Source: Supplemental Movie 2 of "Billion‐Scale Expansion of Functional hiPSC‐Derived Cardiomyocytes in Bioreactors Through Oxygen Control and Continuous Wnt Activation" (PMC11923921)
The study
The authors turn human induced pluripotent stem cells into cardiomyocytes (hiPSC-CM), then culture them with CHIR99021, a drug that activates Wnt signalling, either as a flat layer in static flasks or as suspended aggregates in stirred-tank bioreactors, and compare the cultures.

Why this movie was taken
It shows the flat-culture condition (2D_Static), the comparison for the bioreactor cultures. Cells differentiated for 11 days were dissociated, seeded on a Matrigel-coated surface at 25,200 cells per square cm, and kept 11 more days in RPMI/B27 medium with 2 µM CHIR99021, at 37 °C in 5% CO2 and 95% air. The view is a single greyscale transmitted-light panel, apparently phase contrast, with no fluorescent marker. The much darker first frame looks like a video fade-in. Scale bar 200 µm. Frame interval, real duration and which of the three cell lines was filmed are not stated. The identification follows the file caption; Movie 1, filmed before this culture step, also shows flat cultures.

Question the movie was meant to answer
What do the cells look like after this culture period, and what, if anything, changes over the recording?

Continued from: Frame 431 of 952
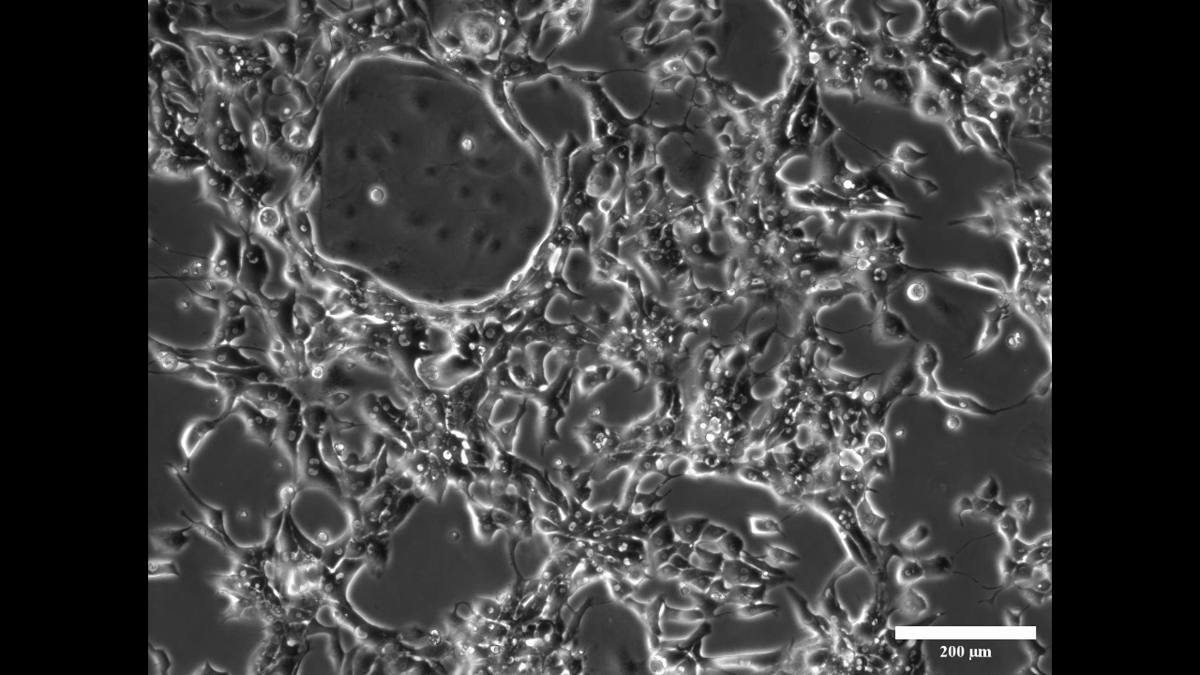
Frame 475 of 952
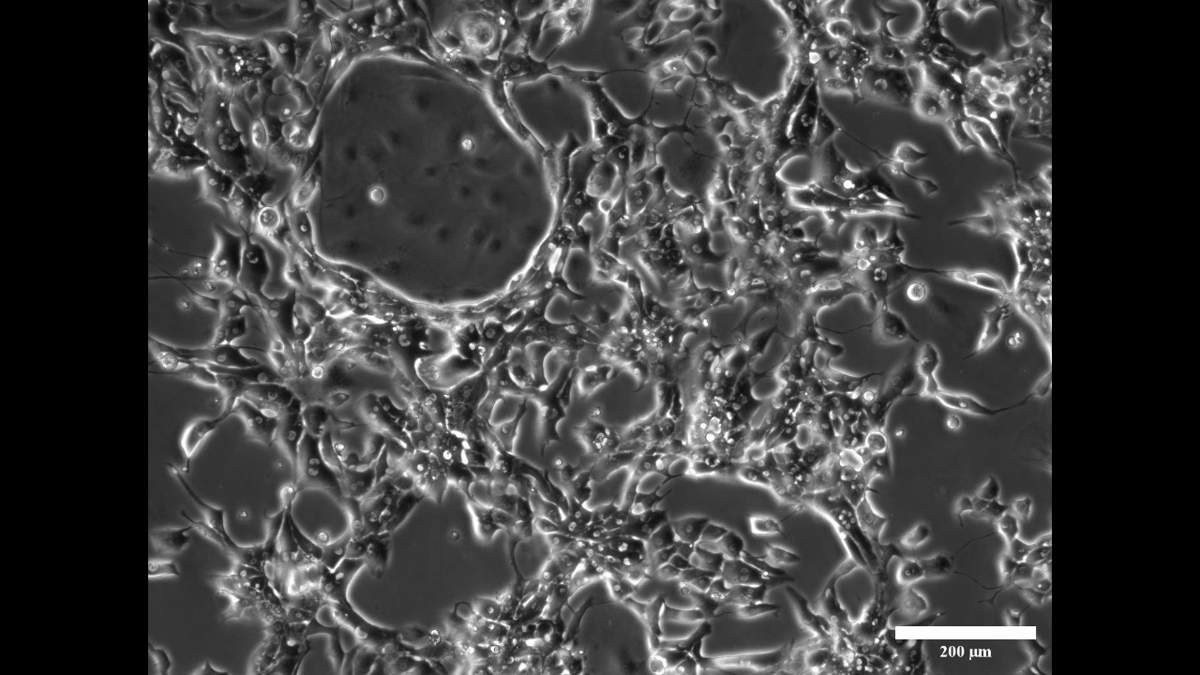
The culture contracts at about frame 443 and is back at rest by frame 475. The cup-shaped cell border just below the rim of the large space moves by about 0.6 µm and recovers its curve.

Neighbouring regions relax at different speeds. The rim of the large space and the strands beside it stay contracted for about 18 frames at half height, whereas the angular cells beside the lower opening need only about nine. Longer action potentials or slower calcium removal in some cells could cause this, as could mechanics: cells that shorten strongly stretch weaker neighbours, which then spring back later. In other work, monolayers of these cells on rigid surfaces showed such varied contraction courses even where their action potentials matched (PMC9299844). So the difference doesn't require different heart-cell types. Calcium imaging alongside the motion would show which explanation holds.

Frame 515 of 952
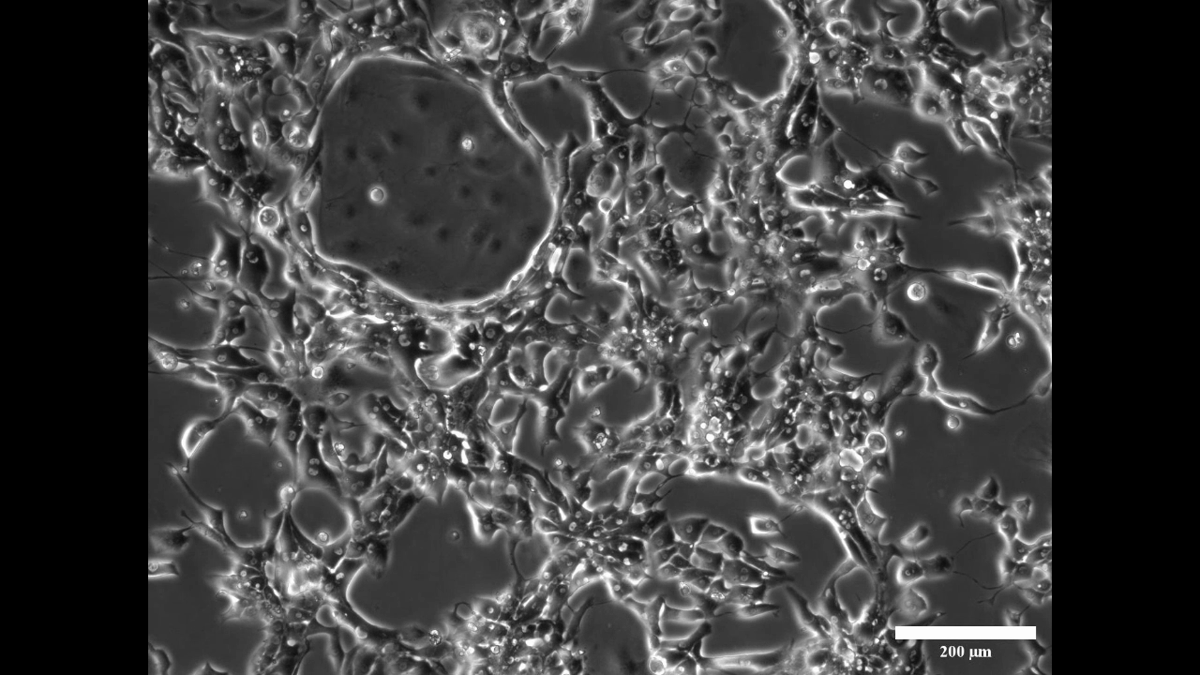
The culture makes two contractions here, one just after frame 475 and another starting as the interval ends. The first is complete, and the crowded junctions above the lower opening move in it as units, by up to 0.8–1 µm.

The directions show where the force arises. Cells around several dense junctions move inward toward the junction from different sides, so each of these nodes acts as a small contraction centre and the thinner strands between them are stretched or dragged. Sarcomere-rich cells probably lie in the nodes, with more passive cells between. As the nodes pull against each other at nearly the same moment, much of their force cancels, and the outline of the network as a whole hardly changes. The refractile bodies on top simply follow the cells they sit on.

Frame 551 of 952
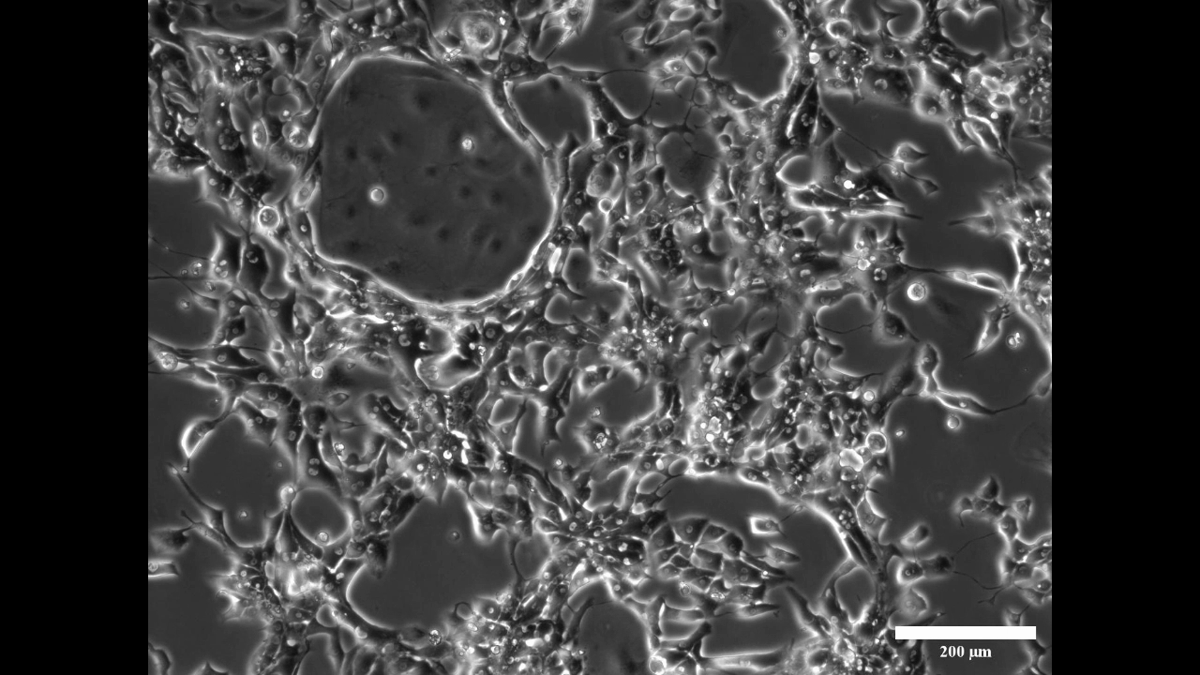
The culture relaxes from one beat and contracts again at frame 551. The cells between the central and lower openings, and the mound of refractile bodies there, shift by about 0.7–0.8 µm at the new contraction.

The diamond-shaped cell inside the lower opening makes a useful contrast. It touches few neighbours, and its bright phase halo suggests a thick, only partly spread body, so neighbours could hardly hold it in place. Yet it moves by no more than about 0.2 µm, close to the limit of what can be resolved, while the angular cells nearby draw in by over 1 µm. It is probably not excited by the network, lacks enough organised sarcomeres, or isn't a cardiomyocyte. Electrical isolation is a reasonable guess because it has so little contact, but stem-cell-derived cardiomyocytes can also beat alone, so isolation by itself doesn't explain its stillness.

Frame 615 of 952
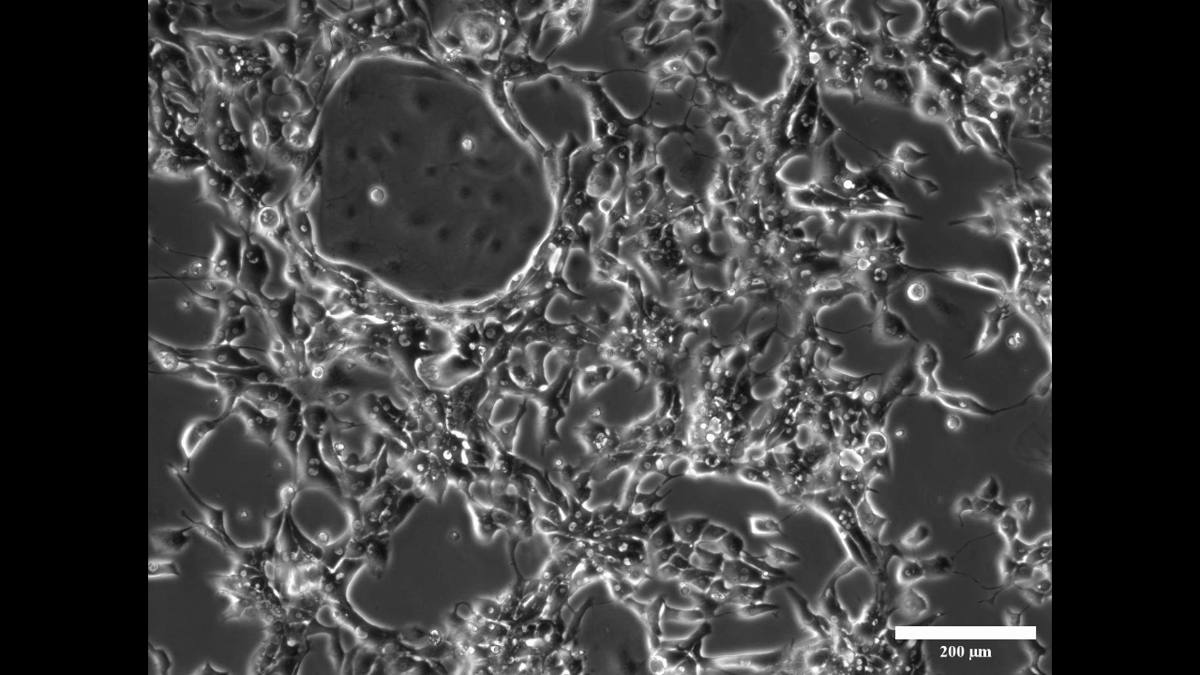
The culture beats once more at about frame 589 and has relaxed by frame 615. The mound of refractile bodies between the central and lower openings changes and returns with that beat, by about 0.7 µm, and the rims of the large and lower spaces take part too. The mound is one of many places moving and not an isolated twitching spot.

The size of the beat stays much the same from one contraction to the next, so the cells aren't visibly tiring. Each cycle must therefore reload its calcium store and clear calcium from the sarcomeres in time for the next. The diamond-shaped cell again hardly moves, which keeps the active tissue limited to the connected groups. Small, poorly anchored bodies on top of the mound make its movement easier to notice than the equal or larger movement of flatter, anchored cells.

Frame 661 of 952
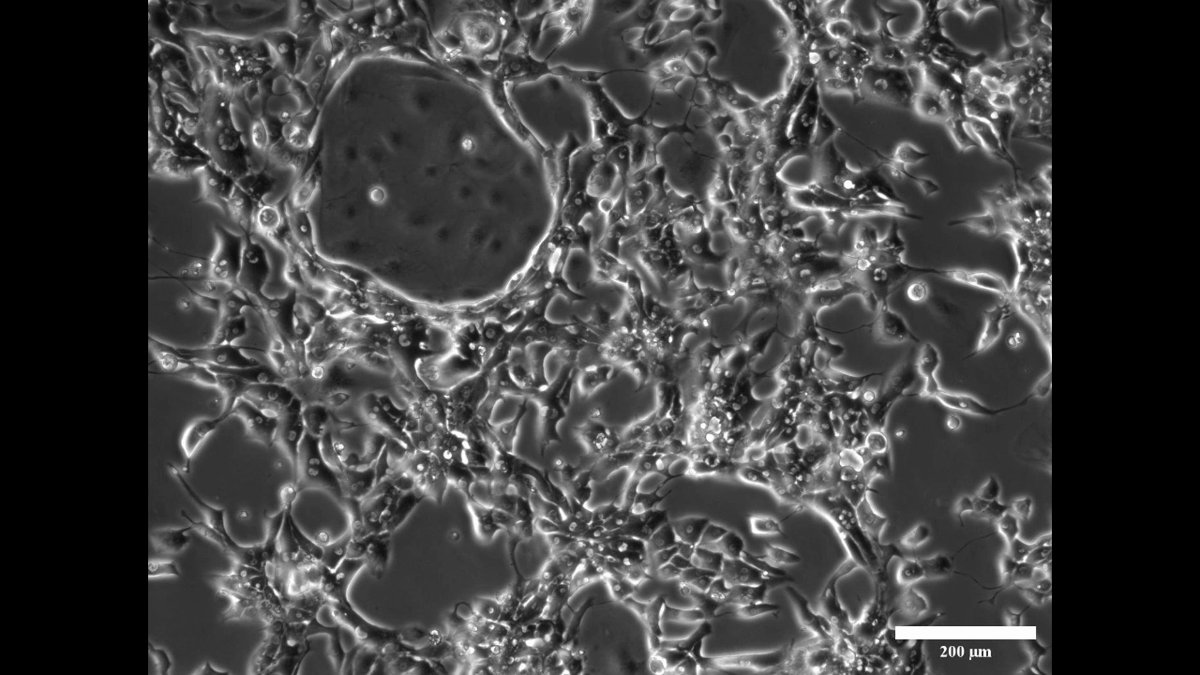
The culture contracts at about frame 627, relaxes, and is contracting again at frame 661. The mound between the central and lower openings and the tissue around the central opening move the same way in both beats and return between them, which is the repeat expected of a pacemaker-driven rhythm.

The relaxed outlines stay constant, so steady tension and adhesion to Matrigel balance between beats. The repeated movement tells us that at least some cells have working excitation–contraction coupling: an electrical trigger, a calcium pulse and sarcomeres able to shorten. How well organised those sarcomeres are, and whether Wnt activation has held them back, isn't visible. Neither is the share of cells that contract themselves as opposed to being pulled. A sarcomere marker with calcium imaging would separate these.

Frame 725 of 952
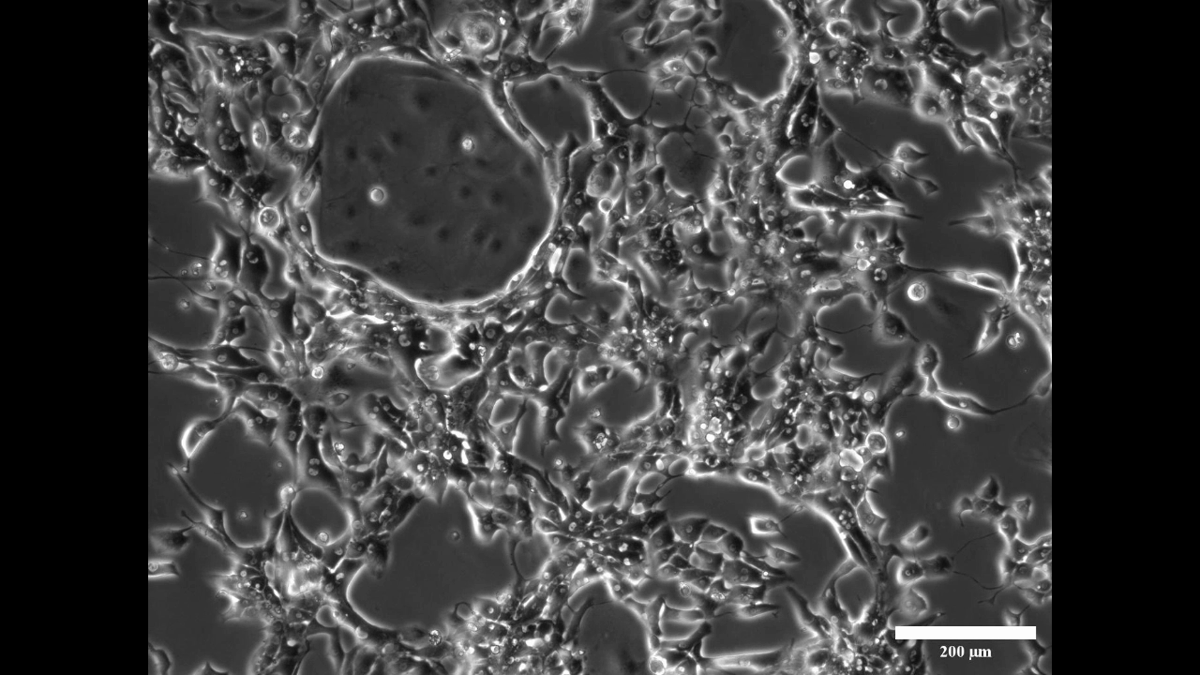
The culture makes one full beat in this interval, at about frame 701, and is at rest by frame 725. It reaches the rim of the large space, the crowded tissue around the central opening and the refractile clusters beside it.

The clusters on the far side of the central opening from the large space rise slightly ahead, by less than one camera step, and the rim and the strands beyond it follow. The lead recurs in many earlier beats. Excitation may start on that side and spread through gap junctions toward the large space. Faster contraction of those cells, or strands that must first be pulled taut before the rim moves, would give the same order. The spacing of the camera images is too coarse to measure a conduction velocity. What is clear is that the delay across the network is a small fraction of the cycle, so the patches are well coordinated despite the gaps.

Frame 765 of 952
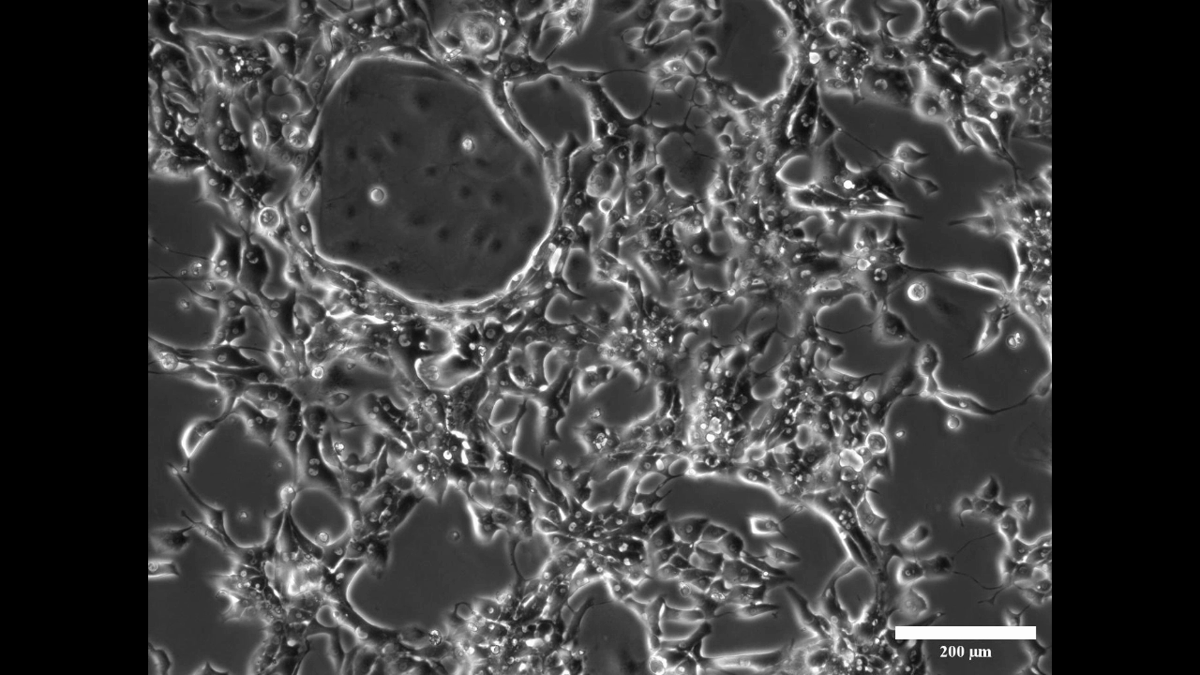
The culture contracts once, at about frame 739, and relaxes before frame 765. The cells around the central opening, the refractile mound and the strands down to the lower opening all take part by fractions of a micrometre to about 1 µm.

Wnt activation therefore hasn't stopped beating in this flat culture. This agrees with other work, in which stem-cell-derived cardiomyocytes exposed to CHIR99021 still contracted although their sarcomeres were less developed (PMC11784517). The drug may reduce force here, but the patchy layout, firm adhesion and any non-cardiomyocytes would also keep the movement small, and no untreated culture is shown beside it. The rhythm says nothing about whether the cells are dividing. In proliferating cardiomyocytes generally, the sarcomeres are taken apart during mitosis, so a dividing cell would be expected to drop out of the beat for a while.

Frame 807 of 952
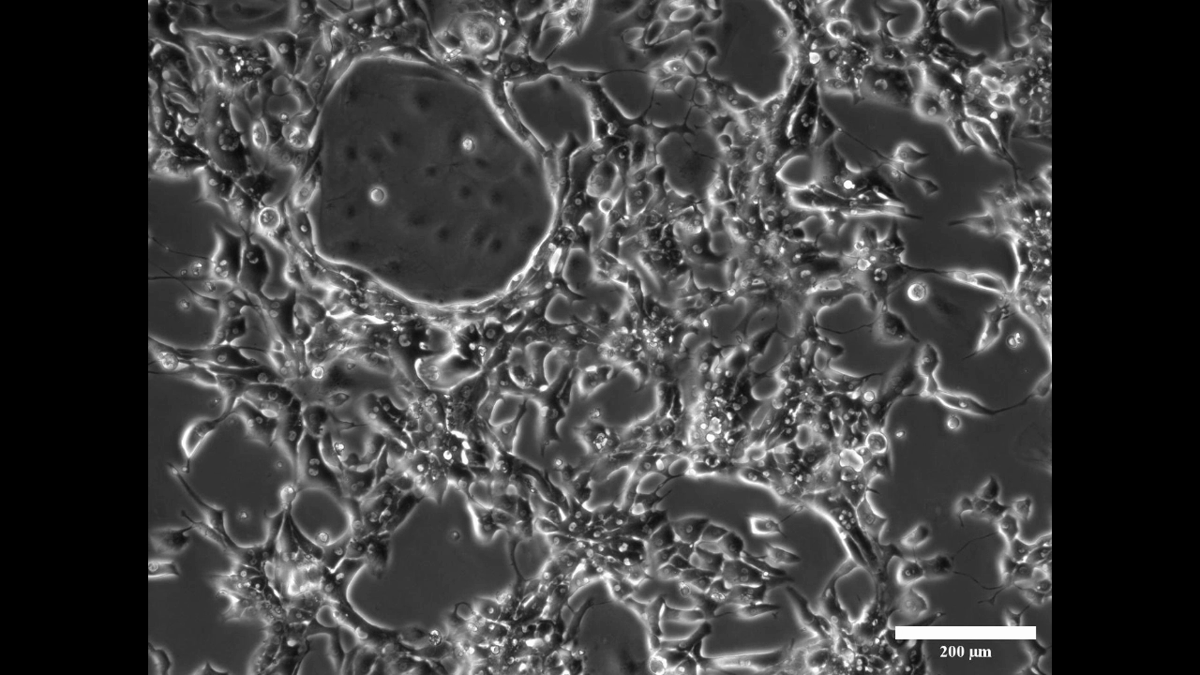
The culture contracts at about frame 773 and has relaxed again before frame 807. The angular cells at the lower opening draw in by about 1.2 µm while keeping their shared borders, so their contacts withstand the pull of each beat.

The beat also gives an internal clock. At 25–30 frames per second, contractions would last roughly a third to nearly a second at half height and come every 1.2–1.5 seconds, which fits contraction and relaxation times reported for single cells of this kind (PMC3984432). Playback is therefore probably near real time.

Temperature may affect the rate. In other work the beating of these cells slowed as they cooled and stopped at around 20 °C (PMC10098744), and the background doesn't say whether 37 °C was kept during filming. The cells here must be warmer than such a stopping point, but mild cooling could make the rhythm slower than in the incubator.

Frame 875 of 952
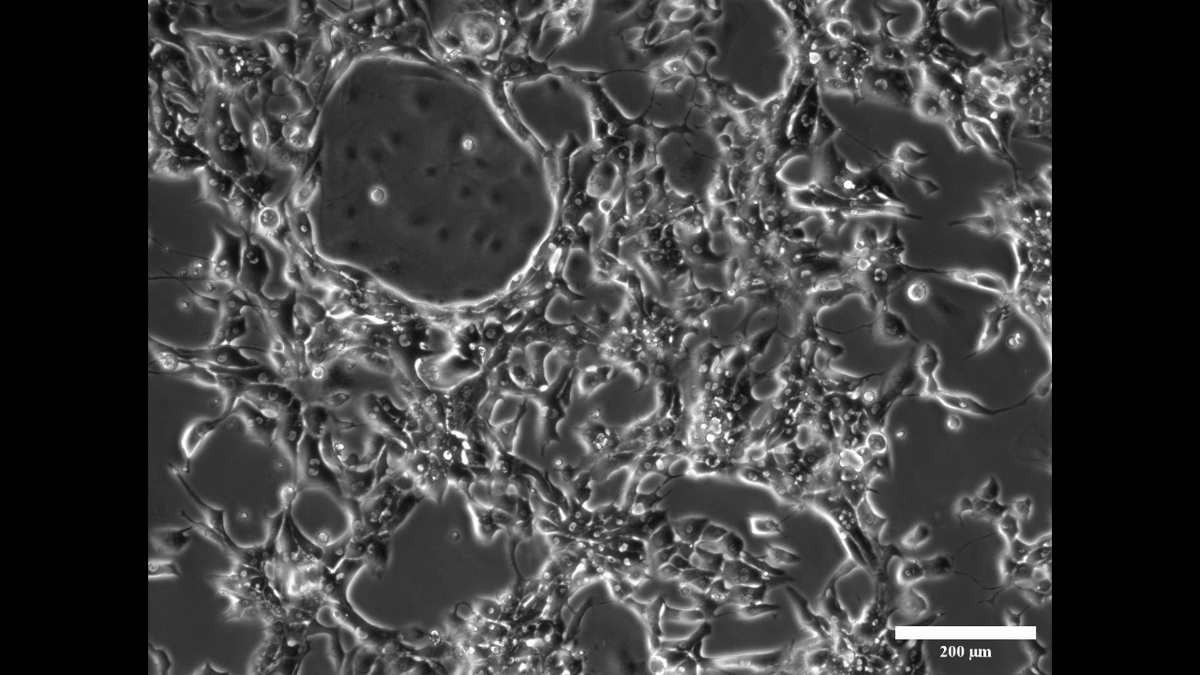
The culture beats twice in this interval, at about frames 811 and 851, and is relaxed at frame 875. Both beats reach the crowded cells around the central opening, the refractile mound, the nearby strands and the rim of the large space.

The network's layout could easily have blocked this. In heart tissue generally, a small active group can fail to excite a larger connected mass, because current leaks through gap junctions faster than the group can supply it; thin strands opening into broad junctions favour such failure. Here every beat seen appears in all the crowded patches, with none skipping. The strands therefore probably conduct well enough, or the patches are joined by thin cells and connections outside the view. Neither voltage nor gap junctions are visible, so this remains an inference from timing.

A small rounded body near the central opening also creeps slowly past its neighbours without returning between beats. It is probably a loose cell or debris.

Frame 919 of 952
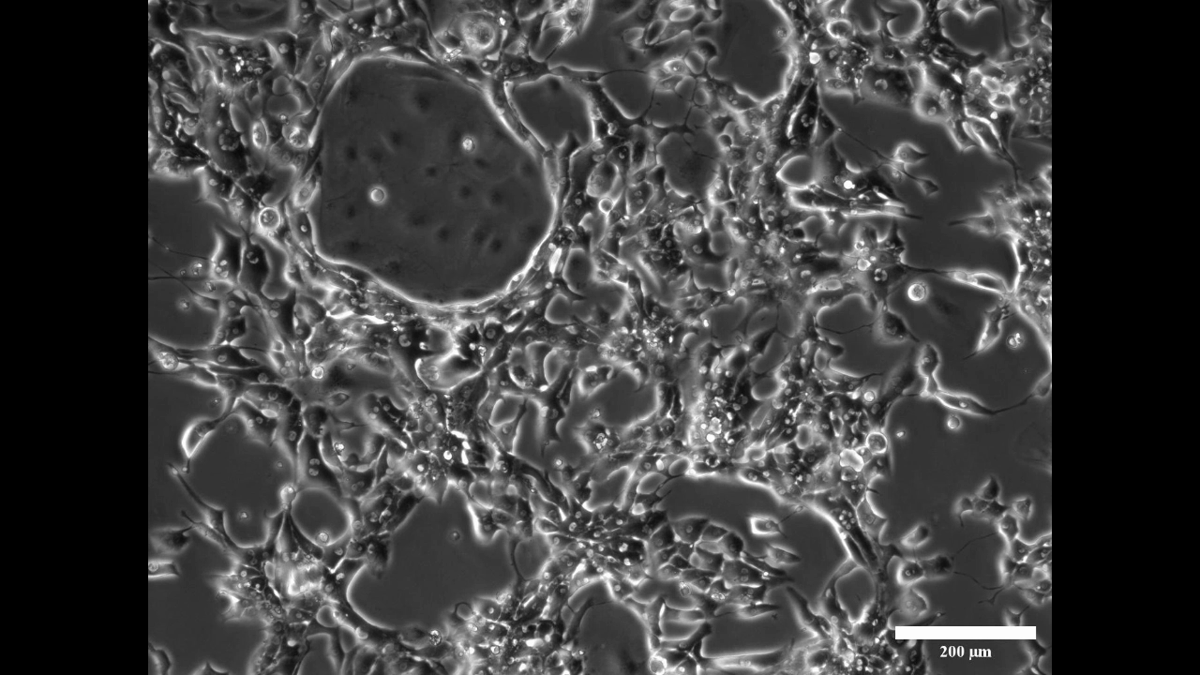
The culture contracts at about frame 889 and is at rest by frame 919. The cup-shaped border below the rim of the large space moves by about 0.6 µm, the strands beside it by about 1 µm, and the star-shaped hub by only about 0.3 µm.

The network's form may record slower forces of the same kind. Beside the lower opening, elongated cells radiate from a crowded rosette that shifts by about 0.9 µm in this beat, and such strands link dense nodes across much of the field. Contractile cells in other cultures can draw a sheet into cords and nodes over hours to days, using non-muscle myosin as well as sarcomeres. Repeated beating toward the nodes could add to that, though each pull here is fully reversed. Uneven seeding or cell loss could also have contributed, and the movie is too short to show the layout forming.

